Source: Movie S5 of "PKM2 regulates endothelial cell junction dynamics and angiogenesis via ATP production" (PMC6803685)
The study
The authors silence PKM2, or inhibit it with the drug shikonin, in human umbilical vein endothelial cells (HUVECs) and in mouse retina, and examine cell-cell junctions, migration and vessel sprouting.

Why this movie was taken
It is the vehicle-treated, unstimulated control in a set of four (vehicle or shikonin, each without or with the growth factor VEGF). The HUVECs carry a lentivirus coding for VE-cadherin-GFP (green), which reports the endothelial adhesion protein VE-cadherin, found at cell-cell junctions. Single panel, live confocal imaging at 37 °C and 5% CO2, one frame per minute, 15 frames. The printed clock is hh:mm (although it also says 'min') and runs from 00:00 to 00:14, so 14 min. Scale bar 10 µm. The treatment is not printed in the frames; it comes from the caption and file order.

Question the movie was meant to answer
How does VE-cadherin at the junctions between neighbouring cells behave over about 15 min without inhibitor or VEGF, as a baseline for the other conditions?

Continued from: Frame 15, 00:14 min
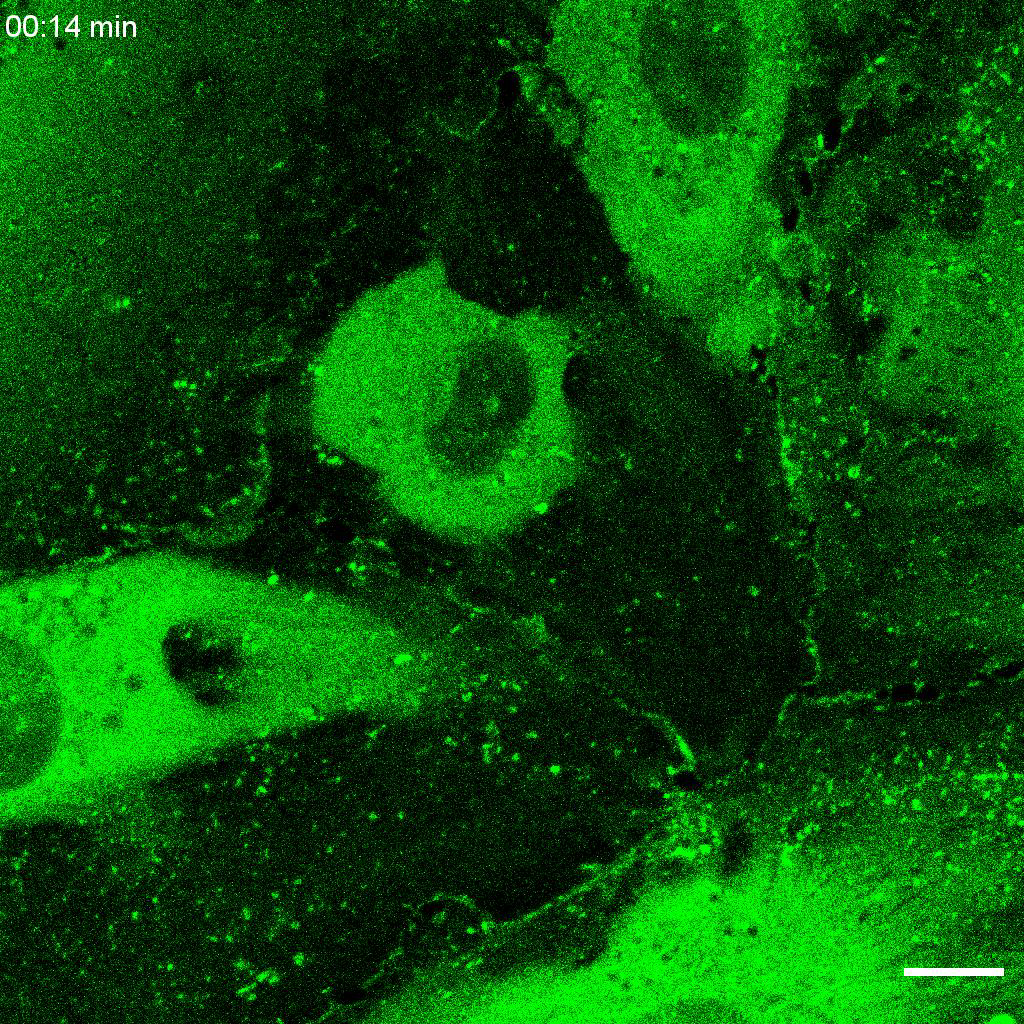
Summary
These HUVECs hold together through VE-cadherin, which binds neighbouring cells and links to actin, while membrane movement, tension and probably vesicle traffic keep rearranging it. At 0 min VE-cadherin outlines much of the central cell, with a broad mesh at its lower right, an 8 µm gap along the lower cells' border and two small pores between the upper and right neighbours. The lower-left contact gathers VE-cadherin into a plaque by 1 min and unfolds it into an arc by 4, with its total nearly conserved until 5 min; it then loses more than 80% of that signal by 9. The cord beside the lower gap loses about 80% by 4 min. The gap narrows, reopens by 3 min, is nearly covered at 7, partly reopens at 8, and stays mostly covered from 9. A three-cell pore, first seen by 2 min, is persistent from 7. The central cell's left side draws in about 7 µm, mostly after 3 min, and its VE-cadherin contact follows. By 14 min junctional and punctate VE-cadherin has fallen by roughly half across the field. Diffuse intracellular signal stays steady, which argues against bleaching; a focus change at the thin cell edges is not excluded.

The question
Without VEGF or inhibitor, VE-cadherin junctions remodel minute by minute: lines become beads, broad bands thin, and gaps open and close while cells stay largely connected. The lower gap at 0, 4, 7, 8 and 10 min shows this best; the right border repairs a hole by 8 min, then becomes more interrupted through 14. The movie answers the question partly. The baseline is dynamic but not a steady state, because junctional signal falls and small openings become more numerous, although total open area does not clearly rise. A control-siRNA movie from the same study loses only about a fifth over 14 min, so this decline may not be typical. The VEGF companion movie shows these same cells, and there the three-cell corner opens to about 17 µm², so this field also serves as its own before-VEGF reference, for one field only. One focal plane cannot separate protein loss from movement out of plane or measure turnover.

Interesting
1. Two pores, each 2–3 µm long, interrupt the upper–right junction in every frame, and the three-cell pore lasts from 7 min, outliving the 8 µm gap. HUVEC gaps are known to favour three-cell vertices (PMC6497229); sites of high tension or poor lamella access may resist sealing. The persistence is clear; the cause is a guess. Z-stacks with membrane and actin markers, plus laser cuts, could test it.

2. The central cell's left perinuclear cytoplasm and outer contact move inward together by roughly 6–7 µm, and the nucleus shifts over 2 µm the same way while the opposite edge of the perinuclear cytoplasm stays put. The neighbour probably follows or is pulled along. I am confident of the movement, not of which cell drives it. Mosaic labelling and local Rho-kinase inhibition or Rac activation would help.

3. Large VE-cadherin puncta beside the lower-left contact fall by nearly half in the first minute and more by 4. They may be vesicles dispersing or surface clusters merging into the junction, but the contact's total signal does not rise as they go, which gives merging no support, though saturation could hide a gain. Faster volumetric imaging with endosome markers and surface-antibody labelling would distinguish these.

